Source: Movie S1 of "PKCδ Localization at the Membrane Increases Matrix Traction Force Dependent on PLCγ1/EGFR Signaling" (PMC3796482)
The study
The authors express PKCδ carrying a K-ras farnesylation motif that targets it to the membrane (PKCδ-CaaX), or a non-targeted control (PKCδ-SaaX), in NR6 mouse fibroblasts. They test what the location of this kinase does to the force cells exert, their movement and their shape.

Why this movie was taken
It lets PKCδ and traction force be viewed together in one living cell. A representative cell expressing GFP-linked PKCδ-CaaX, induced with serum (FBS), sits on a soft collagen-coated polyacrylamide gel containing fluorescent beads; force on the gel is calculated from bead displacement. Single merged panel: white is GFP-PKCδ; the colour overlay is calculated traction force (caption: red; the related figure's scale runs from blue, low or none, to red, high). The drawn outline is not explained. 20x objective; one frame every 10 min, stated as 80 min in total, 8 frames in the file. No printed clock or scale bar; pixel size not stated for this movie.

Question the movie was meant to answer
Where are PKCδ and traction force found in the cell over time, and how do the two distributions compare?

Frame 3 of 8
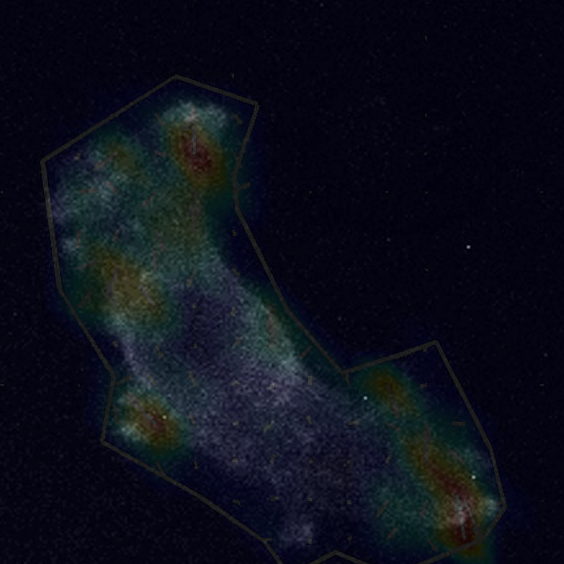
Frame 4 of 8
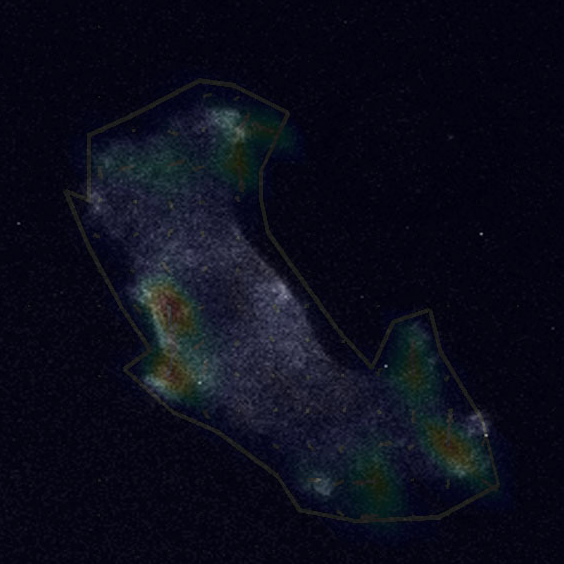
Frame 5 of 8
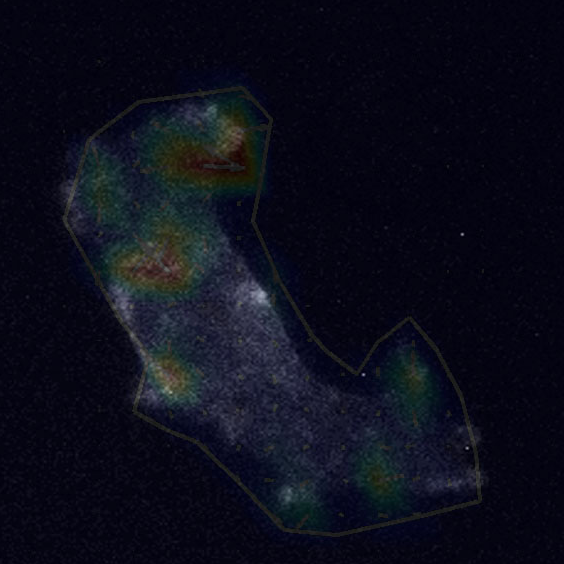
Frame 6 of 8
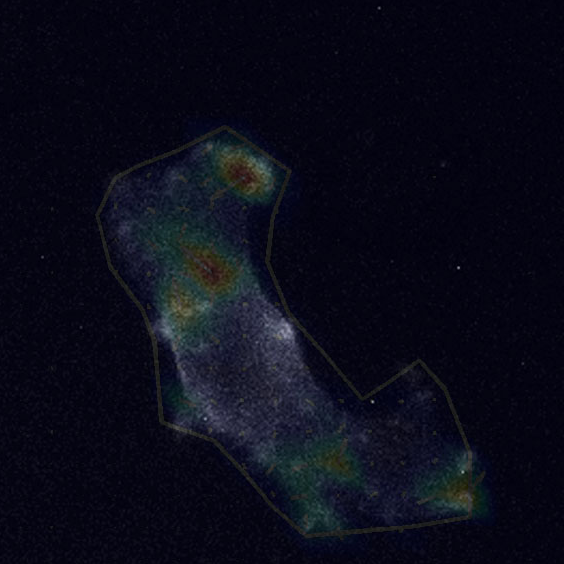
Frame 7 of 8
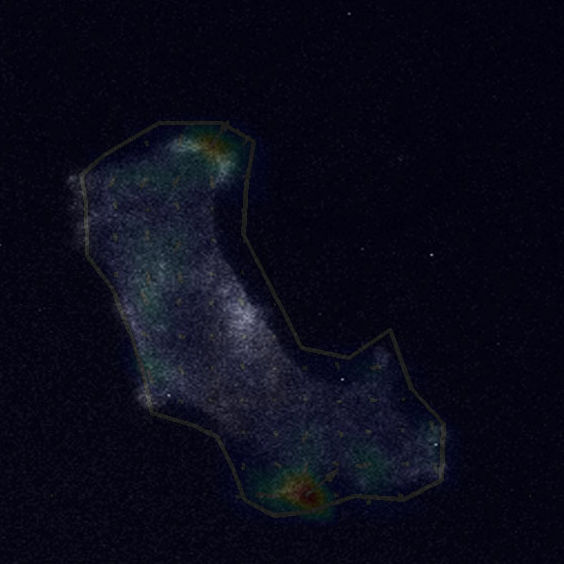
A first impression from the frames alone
Traction often lies just inside a PKCδ-bright rim, an offset that same-pixel comparison would miss. Seen in frames: at the flank edge and side protrusion in frame 4, and at the notch-end corner in frame 8, the brighter PKCδ lies at the outer rim with the force patch immediately inside it. Overlap is only partial. The notes report whole-cell correlation near zero, but a same-pixel correlation is blind to a consistent offset normal to the edge. Established elsewhere: protruding or ruffling membrane commonly lies outside the contractile adhesion zone. Inference: membrane PKCδ may mark the protrusive rim while force is applied one zone behind it. Traction blur and an inaccurate outline could also shift the peak.

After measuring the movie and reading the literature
PKCδ-to-force offset cannot be resolved here
At a few spots in this one cell the bright kinase signal sits just outside a force patch, but over all patches it lies inside about as often, and the two pictures are overlaid too loosely to tell a real small shift from none.

A fibroblast usually pulls on its substrate behind its thin protruding rim. The first reader proposed that membrane-targeted PKCδ marks that rim, with force one zone inside, and that same-pixel comparison misses this.

Three tests the claim needs cannot be run: no membrane-GFP-only cell, no SaaX cell with traction and no bead-to-GFP alignment are available, and the other two movies have no force channel. The test that could be run does not support 'often'. Among 53 force peaks near the edge of this one cell, bright PKCδ lay outward in 19, inward in 26 and coincident in 8. Randomly placed peaks gave a similar outward share, and rim brightness did not predict force at any inner depth beyond chance.

The named examples are visible. After separating the colour overlay from the grey signal, PKCδ lies about 12 and 6 pixels outward at the two frame 4 sites and 17 pixels outward at the frame 8 corner.

The overlay is too loose to decide between a real offset and none. Fixed bright specks show that the GFP picture was stretched unequally from frame to frame, by up to 12% in aspect, while the force grid stayed square. The drawn outline must move 10-22 pixels sideways in five of eight frames to fit. Force is sampled about every 35 pixels. Figure 2C merges the time point matching frame 6 a second time, and its left-flank force patch lies, by eye, about 16 pixels from its movie position relative to the same bright spot.

I therefore tested the power of the measurement. A planted 14-pixel offset is recovered with perfect alignment (54 of 67 outward), but with this movie's grid and fitted distortion it gives 21 outward and 17 inward of 50, close to the real data. So the mixed signs do not refute the idea. After loosely fitting outline to GFP, the counts lean outward (16 of 33; 10 of 17 in the strictest setting), and two frame 4 sites keep their offset. Exact co-location, similarly degraded, would give far fewer outward cases (6 of 53) than observed.

The paper says forces act mainly behind the leading edge but measures no offset from PKCδ. The general layering is known: Rho-family activity within 2 µm of the edge, traction highest 4-6 µm inside (PMC8942371).

Verdict: local examples seen, generality not confirmed, mechanism untested. The visible layering is within overlay error, and this movie cannot tell whether a real 2-3 µm offset lies beneath.

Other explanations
(a) Real layering, PKCδ-bright rim with force a zone behind: about 20%. For: named sites; frame 4 flank survives fitting; lean outward after fitting and similarity to a degraded 14 px offset; precedent in PMC8942371. Against: 26 of 53 inward raw; no rim cross-correlation, and after fitting the rim correlation is negative at and near the edge (-0.29 at depth 0).

(b) One fixed channel shift in image direction as the sole cause: about 10%. For: 5 of 8 frames need leftward overlay shifts; left-facing peaks median +2.6 px, right-facing -3.7. Against: weak (6 outward and 4 inward against 3 and 7), and shift and scale differ by frame.

(c) Thick or ruffled membrane making any membrane GFP bright at the edge: untested, no GFP-CaaX-only control. It explains the bright rim, not the force position, so it can hold with any of the above.

(d) Overlay colour hiding GFP: not the main cause, since the separated GFP layer still shows the frame 4 offset.

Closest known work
PMC8942371 (opened in passages) is nearest: most Rac1-GTP and RhoA-GTP signal within 2 µm of the cell edge, highest traction 4-6 µm inside, over many cells. Same kind of layering; differs in molecule (not PKCδ) and in registered edge windows. What would be left as new is only the PKCδ case, which this movie cannot establish.
PMC3796482 (source, opened): forces primarily behind the leading edge; no PKCδ offset.
PMC2581916 (opened in passages): edge motion and traction in spreading fibroblasts; no PKCδ offset in the passages read.
PMC2535565 (abstract only): lamellipodium and lamellum zones with adhesions at their boundary.
PMC5292691 (abstract only): accuracy limits of traction microscopy at small adhesions.

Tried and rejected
- My earlier verdict that the interpretation is 'not supported' by an informative null: withdrawn, because the planted offset is lost once the grid and distortion are added.
- Automatic traction-support masks leaked and failed in frame 7; not used.
- First outline fill failed in frames 1 and 3; redone.
- Full-resolution affine fit stopped after frame 5, apparently at the time limit; repeated more coarsely with similar values. The fit is loose (IoU 0.77-0.84), so results after fitting are not a corrected truth.
- Depth profiles: GFP rises to a plateau by 10-20 px with no average rim peak; mean traction peaks deeper in most frames. This does not show a PKCδ rim.
- Negative correlation of rim GFP with traction at or outside the edge (-0.14 to -0.24 raw, -0.26 to -0.29 after fitting): outside the null, exploratory, one cell, non-independent frames; overlay spill could produce it.
- Same-pixel correlation -0.13 to 0.26 by frame, as the reader's notes said.
- Not run because no data exist: GFP-CaaX-only control, SaaX traction, bead-to-GFP channel alignment.

